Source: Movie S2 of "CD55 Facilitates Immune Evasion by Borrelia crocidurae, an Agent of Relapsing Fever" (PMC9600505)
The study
The authors ask whether CD55 (also called DAF), a complement-regulating protein found on the surface of erythrocytes (red blood cells, RBCs), plays any part in infection by B. crocidurae, a blood-borne spirochete known to associate with erythrocytes. They compare wild-type C57BL/6 mice with CD55 knockout (DAF-/-) mice on the same background.

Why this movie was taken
It shows blood from an infected CD55 knockout mouse; a companion movie (Movie S1) shows blood from an infected wild-type mouse. Mice were infected intraperitoneally with 100,000 spirochetes. Blood was collected at day 7 postinfection, immediately diluted in PBS and viewed by dark-field microscopy within 1 h of the draw. There is no fluorescent marker: cells and bacteria appear bright by scattered light on a dark background. Single panel. No clock or scale bar is visible in the first and last frames, and the frame interval and scale are not stated.

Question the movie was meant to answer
How do B. crocidurae spirochetes and RBCs behave relative to each other in blood from an infected mouse lacking CD55?

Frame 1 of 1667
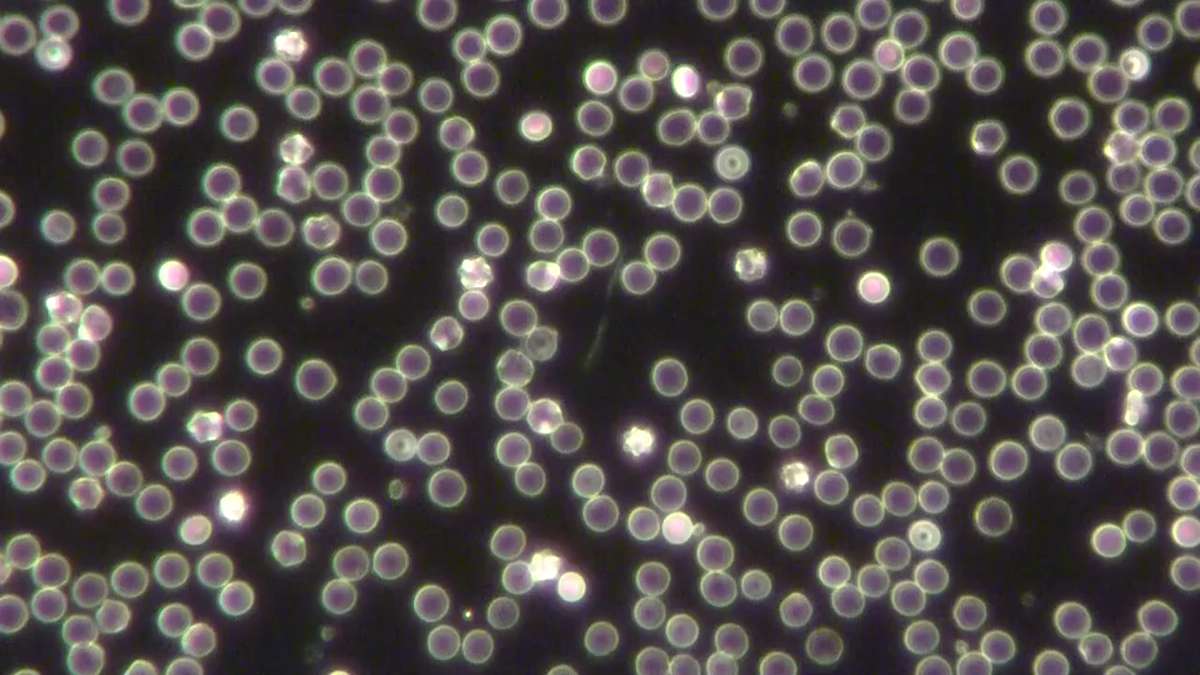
This is diluted mouse blood in which a motile bacterium shares the plasma space with erythrocytes. *B. crocidurae* swims by rotating flagella housed in its periplasm, which drive waves along its thin helical body. In other work, it binds RBCs and gathers them around itself in rosettes, which may hide it from antibody and could obstruct small vessels. CD55 is a GPI-anchored protein that normally protects RBCs by speeding the decay of complement C3 and C5 convertases. These RBCs lack it, so the movie asks whether spirochetes still contact, hold or deform them without it.

At the start, most RBCs are smooth and separate or touch in pairs and short chains, their edges scattering light as rings; none of these groups clearly surrounds a spirochete, so crowding or settling could explain them. A minority are crenated echinocytes, and some are compact, strongly scattering cells, probably spherocytes or cells seen at another angle. Dilution and handling could cause crenation, so it cannot be assigned to infection or complement. The small bodies between cells are probably platelets or fragments. One faint, slender filament in the central gap beside a small RBC group is probably a spirochete, slightly out of focus; a single frame cannot show whether it swims or is attached.

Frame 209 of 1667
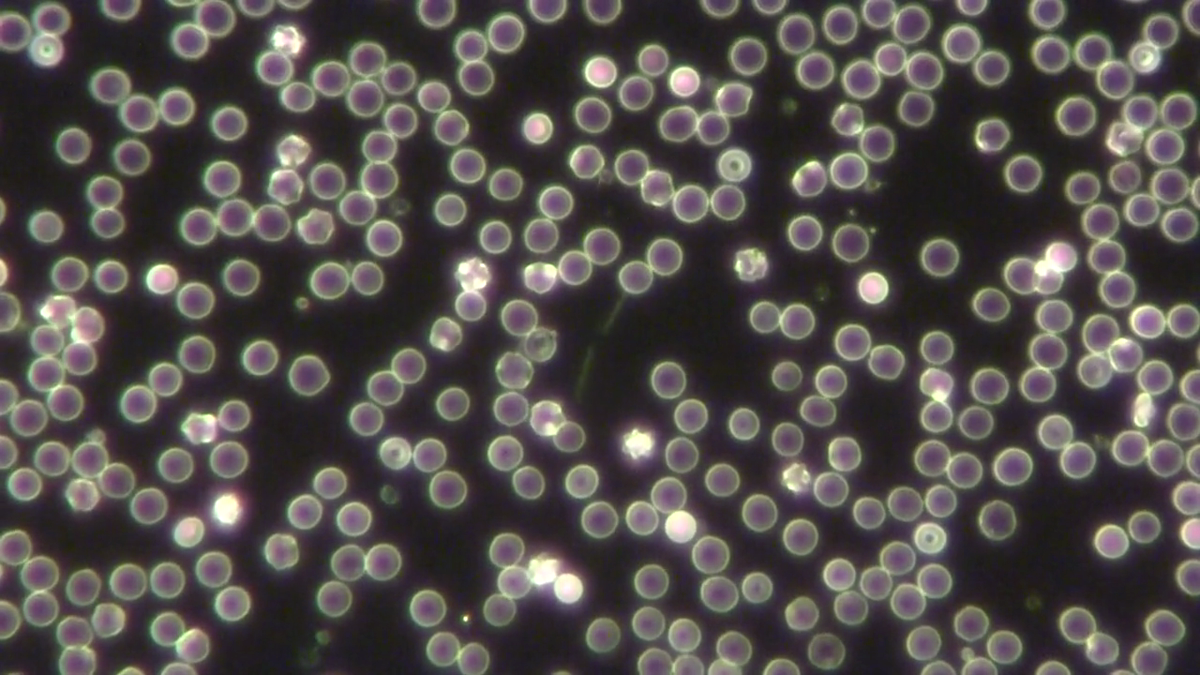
The spirochete first lingers with its upper half slipped past the lower cell of the neighbouring RBC pair, then slides out along its own axis into the gap. From about frame 100 to frame 209 it moves lengthwise by roughly one RBC diameter, and its upper end finishes beside that lower cell. Just before the slide the two halves of the body tilt independently and fine zigzags run along it, as expected when periplasmic flagella bend a helical body. RBCs nearby shift much less, so drift alone is unlikely, and no lasting tether to the pair is evident.

The body is about three and a half RBC diameters long and has a faint break near its middle, where it hinges. The break travels with the body, so it is probably a structural feature, such as a division site, and not a passing wave.

The RBC pair turns only slightly and is not towed, and no RBCs gather around the spirochete, so there is no rosette. Elsewhere, RBCs shift slowly alongside their neighbours, as expected from drift and settling, and crenated cells stay crenated. One bright oval cell now looks round and another strongly scattering cell shows an ordinary ring, so tilting probably explains some of the compact cells noted earlier.

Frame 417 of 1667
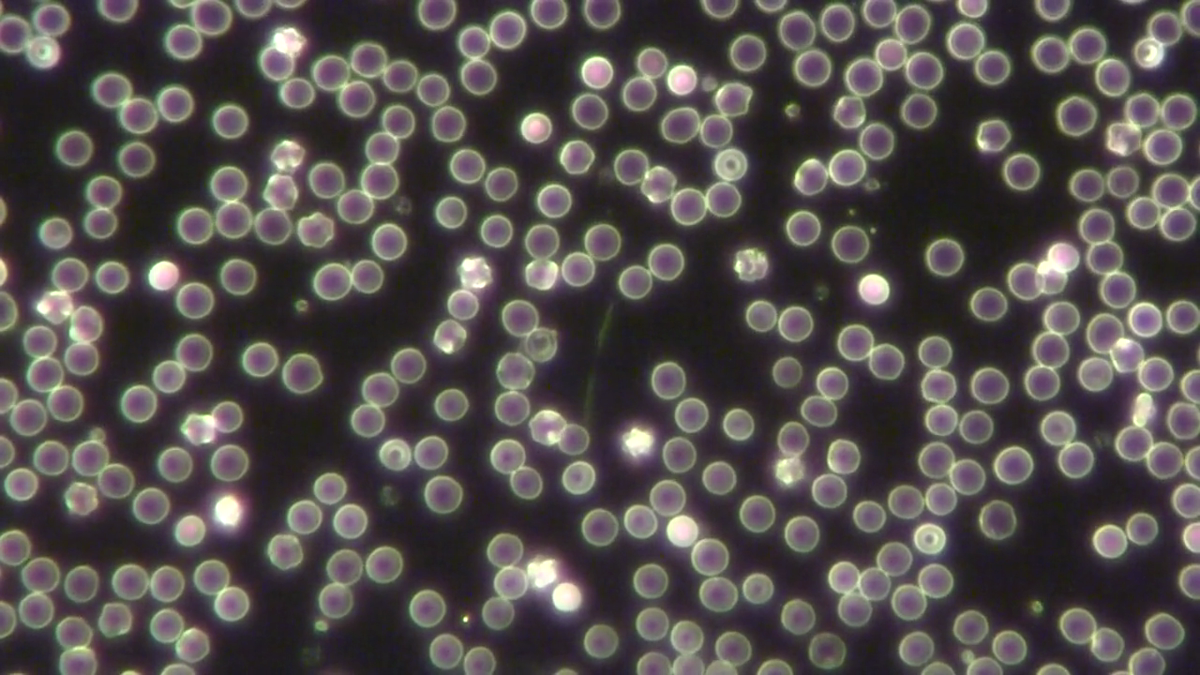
The spirochete keeps sliding lengthwise away from the RBC pair and toward the RBC beside a crenated cell below, by a further two thirds of an RBC diameter, with one small slip backward on the way. Its upper end now stands clear of the lower cell of the pair by a visible gap, while its lower end has come close to the other RBC. Both ends and the mid-body break advance together, so this is real displacement and not a tip lost to focus. Any earlier contact with the pair was therefore brief or loose.

The body remains slender and gently curved, and its changing tilt and bright segments fit slow flexing by periplasmic flagella, though passive drift could contribute. The RBC pair is not towed along or visibly dented, and no RBCs gather around the bacterium. Neighbouring RBCs only jostle slightly and crenated cells keep their shape, so this spirochete still shows no firm RBC capture or rosette.

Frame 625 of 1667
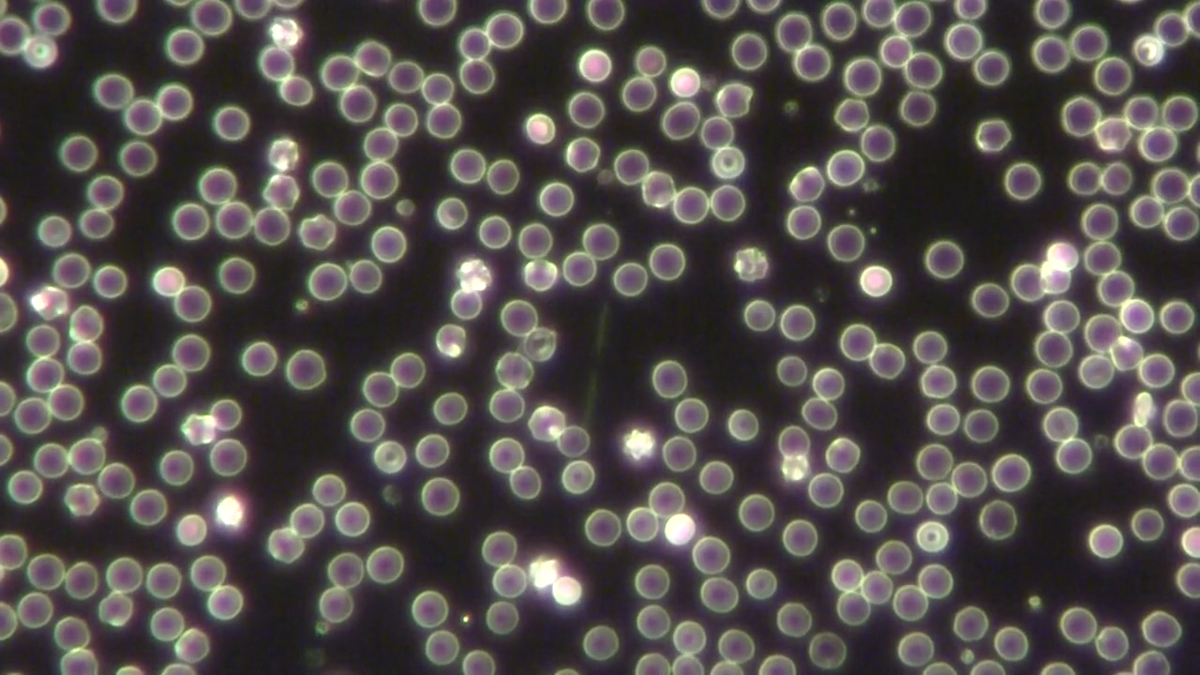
The spirochete now shuttles back and forth along its own axis in the gap instead of making steady headway. It backs up slightly, advances, backs up again near frame 505, advances by about two thirds of an RBC diameter to near frame 559, then retreats, ending almost where it started. Nearby RBCs barely shift, and the reversals follow the body axis, so this is probably active swimming that repeatedly switches direction. In other spirochetes, back-and-forth movement comes from reversal of the flagella at the two ends (PMC7225975).

The bacterium is therefore motile and not stuck to the glass, although its lower end, which overlaps the RBC beside the crenated cell, might be lightly held or obstructed. That RBC is neither pulled nor dented.

RBCs elsewhere only jostle, with no new clustering around the bacterium. Several small, strongly scattering cells dim to a ring with a bright centre while staying round and intact, which fits a change in tilt or height rather than lysis. Crenated cells remain crenated, so there is no visible sign of progressive RBC damage despite the absence of CD55.

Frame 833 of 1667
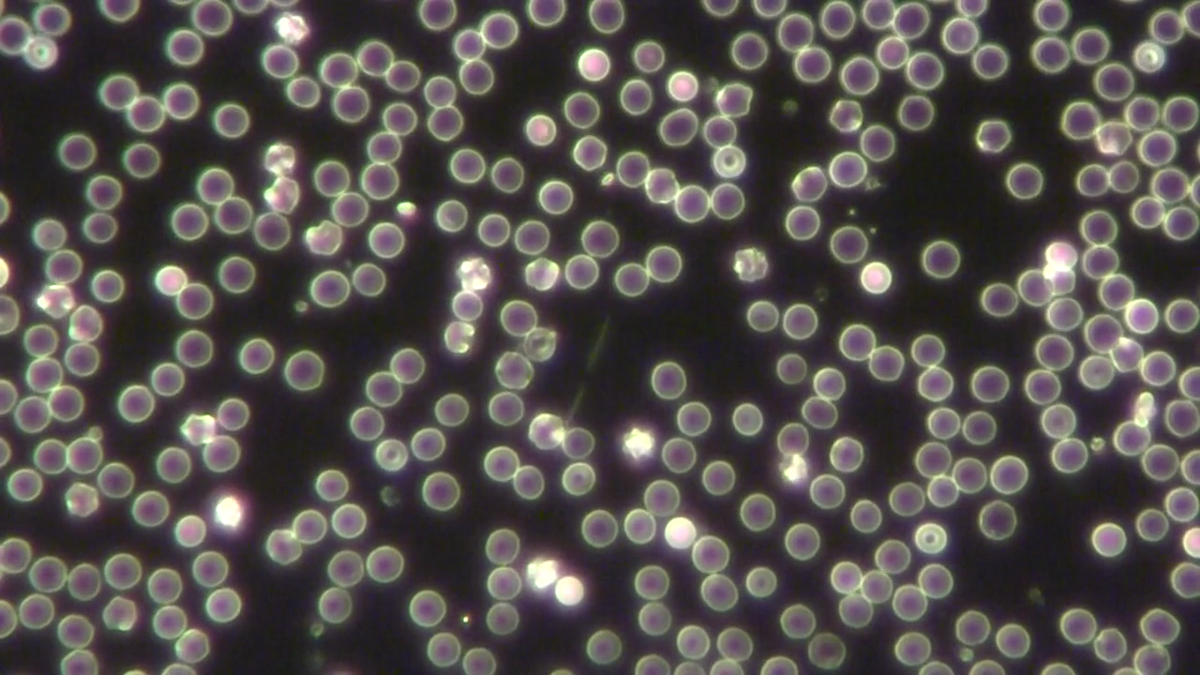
The spirochete continues to reverse along its axis: it backs up toward the RBC pair by about a third of an RBC diameter by frame 685, hovers, then turns and advances by nearly a full RBC diameter in the last few dozen frames. It also pivots, so its lower end now reaches the junction between the crenated cell and its smooth neighbour. The two halves tilt differently about the mid-body break, and fine beading and zigzags appear along them near frame 760. With nearby RBCs almost still, flagellar bending and reversal explain this better than Brownian rotation or local flow.

The lower end starts to pass beneath or above the two cells at this junction, so contact cannot be told from overlap. It has no mechanical effect: neither RBC is pulled, dented or newly crenated, and no rosette forms. The crenation there predates the spirochete's approach. Elsewhere, crenated cells turn in place and two small platelet-like bodies scatter more strongly, probably through tumbling or a change in height, with no visible RBC lysis.

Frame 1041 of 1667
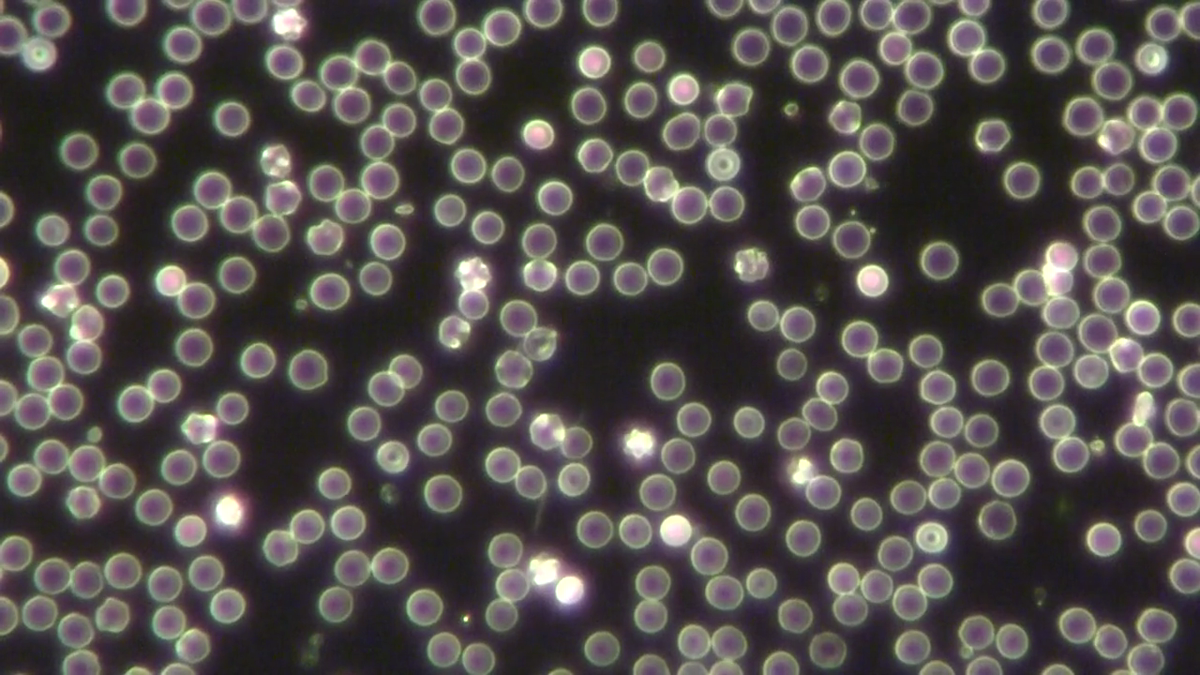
The spirochete swims out of the gap where it had lingered, passing beneath or above the crenated cell and its smooth neighbour. It first advances, backs up by about half an RBC diameter to near frame 935, then turns and runs forward without stopping, covering more than two RBC diameters by frame 1041. As the upper end draws down toward the crenated cell, the lower end emerges beyond the cells below and crosses the next gap. Near the end both tips are visible at once, about three and a half RBC diameters apart, and they advance together. This is therefore one long bacterium in a sustained run, not a second spirochete coming into focus.

The RBCs it crosses hardly move, so drift cannot explain the run; flagella-driven swimming at a slightly different height fits. It was not firmly stuck to the glass or to RBCs, and it leaves no RBC towed, dented or newly crenated. Any contact during the crossing was too weak or brief to stop it, and no rosette forms. Two platelet-like bodies dim again, supporting tumbling or height change.

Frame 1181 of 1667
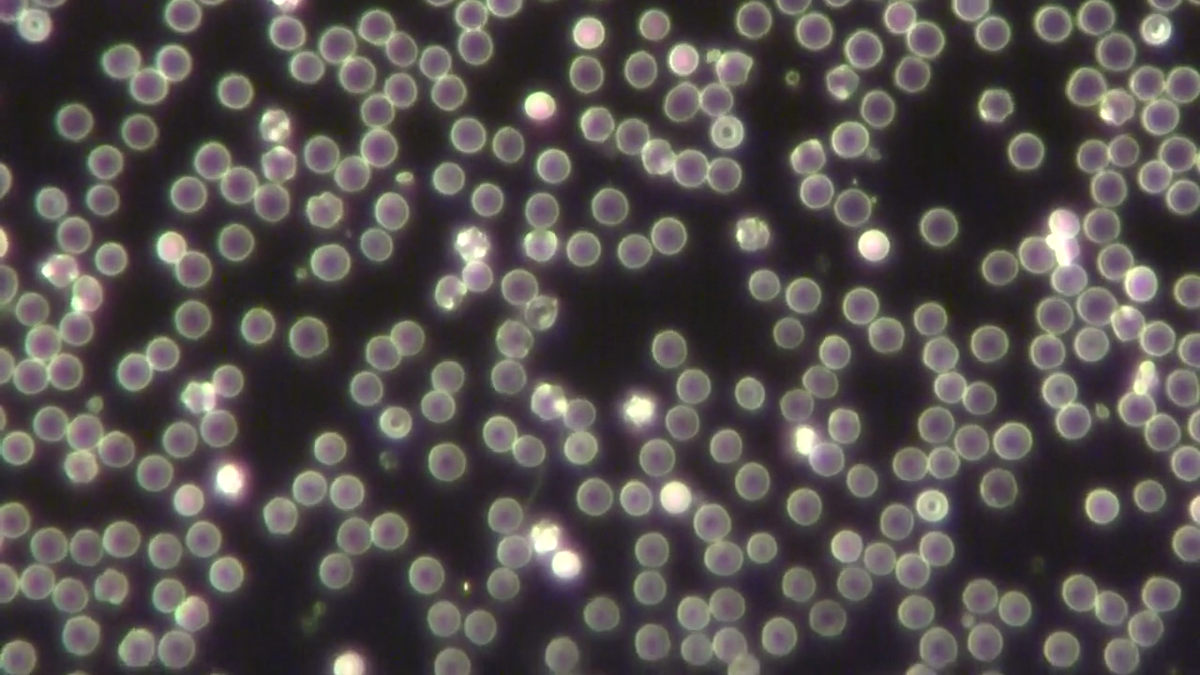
The spirochete ends its run and pauses with its body crossing an RBC pair. It advances a little farther at first, its tail leaving the old gap, then stops as its lower end reaches the crenated cell below. Only the stretch between the pair and that cell is visible, so the rest must lie under or over the pair and the crenated cell beside it.

Near frame 1100 the visible body swings steep, kinks sharply and shows fine undulations, then straightens and slants again without net progress. Such a quick, local bend fits flagellar flexing better than Brownian rocking. The bacterium may have been stopped by the crenated cell in its path, or it may hold a cell loosely.

None of the RBCs it touches or overlaps is pulled, dented or drawn around it. At the end, all cells shift together by nearly one RBC diameter, which indicates stage movement or bulk flow, not swimming. The filament is also fainter, probably through defocus. Crenated cells turn but stay crenated, and no RBC visibly lyses.

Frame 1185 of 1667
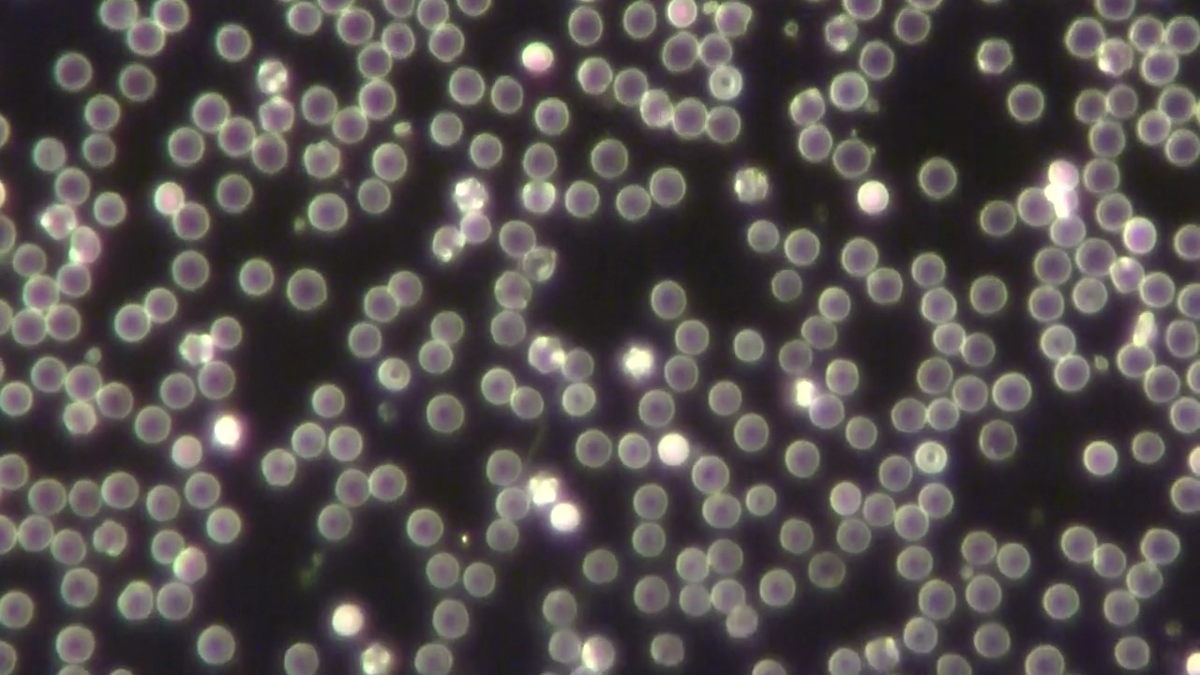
The spirochete stays paused across the RBC pair, its visible part lying between the lower cell of the pair and the crenated cell below, with no clear swimming of its own in this very short interval. All the cells shift together by about one RBC diameter, and the bacterium keeps nearly the same place and slant among them. Smooth RBCs, crenated cells and platelet-like bodies also keep their spacing. Flow would probably carry freely suspended cells at different heights by different amounts, so this now favours stage movement over the bulk flow I also allowed earlier.

Moving with its neighbours is therefore not evidence that the spirochete is bound to them. Its upper part is hidden by the RBCs it crosses, and its faint outline is too soft to resolve contact or a flagellar wave. No RBC is dented, drawn into a rosette or visibly lysed, so the interval adds nothing about how CD55 loss affects binding.

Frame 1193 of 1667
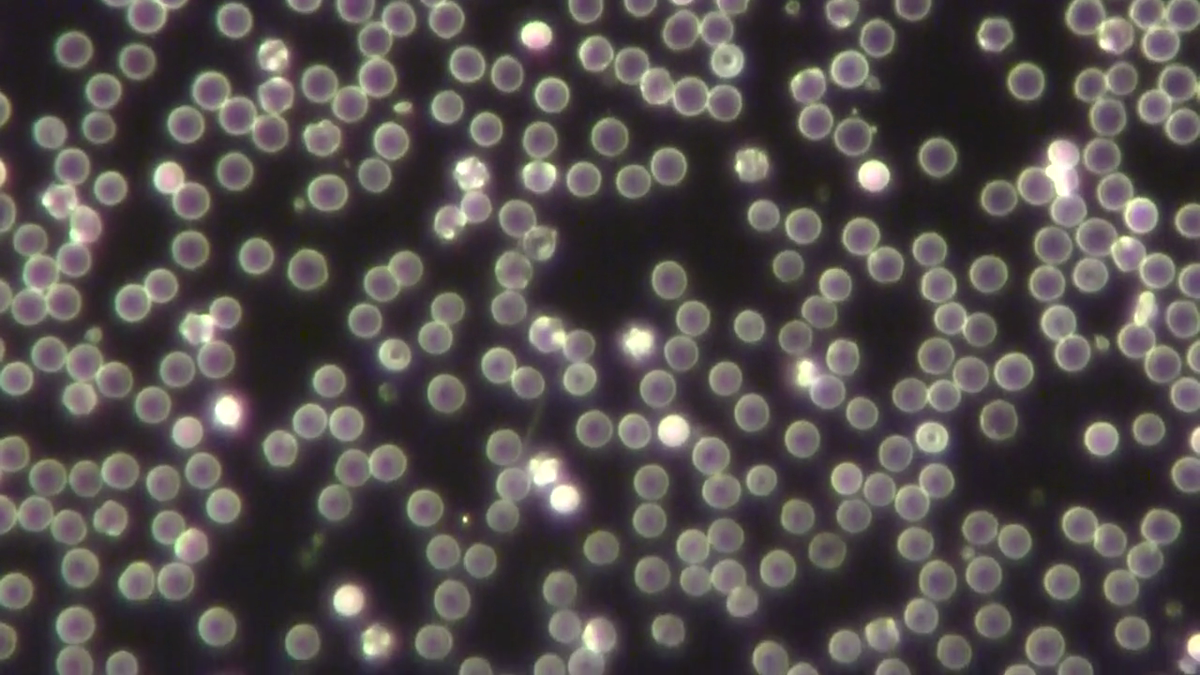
The spirochete remains paused across the RBC pair, with no swimming or flexing that can be separated from the movement of the whole field. All the cells slide together by between half and one RBC diameter, smooth RBCs, crenated cells and small platelet-like bodies alike, and the faint filament keeps its slant and its place among them. This shared shift again fits stage movement.

The interval is too short to rule out slow flagellar bending. The visible part of the body emerges beside the lower cell of the pair, but the soft outline cannot distinguish binding from simple proximity or overlap at another height. RBC outlines look slightly crisper, probably from a small focus change rather than a change in the cells. No RBC is dented, newly crenated, lysed or drawn into a rosette, so the evidence on RBC binding without CD55 is unchanged.

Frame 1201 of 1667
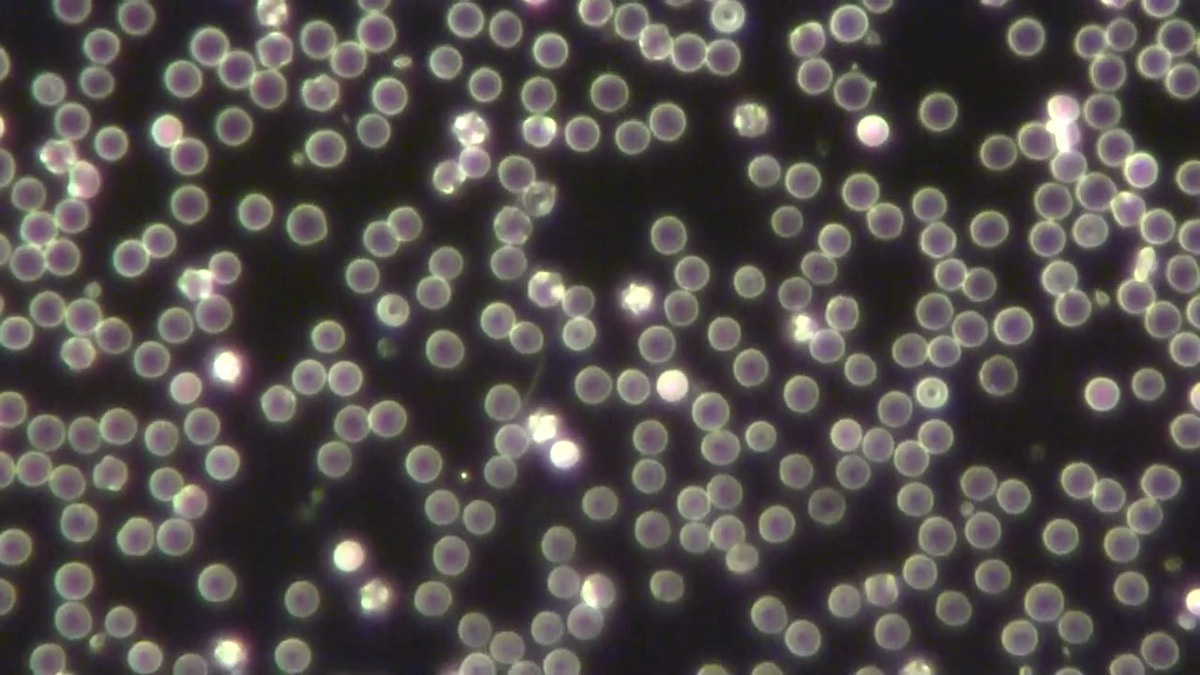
The spirochete is still paused across the RBC pair, and I see no swimming of its own. All the cells slide together by a little over one RBC diameter, speeding up and then slowing, and the filament keeps the same slant, gentle curve and position among them. No cell lags or overshoots as the slide slows, which again fits stage movement rather than flow, and the spirochete is not being left behind or pulled along separately.

Its visible part runs from beside the lower cell of the pair to near the crenated cell and the smooth RBC beside it, without a resolvable attachment. Slow flagellar bending could still be too small to see over so few frames. Neighbouring RBCs stay round, crenated cells stay crenated and no rosette forms, so this adds nothing new about binding without CD55.

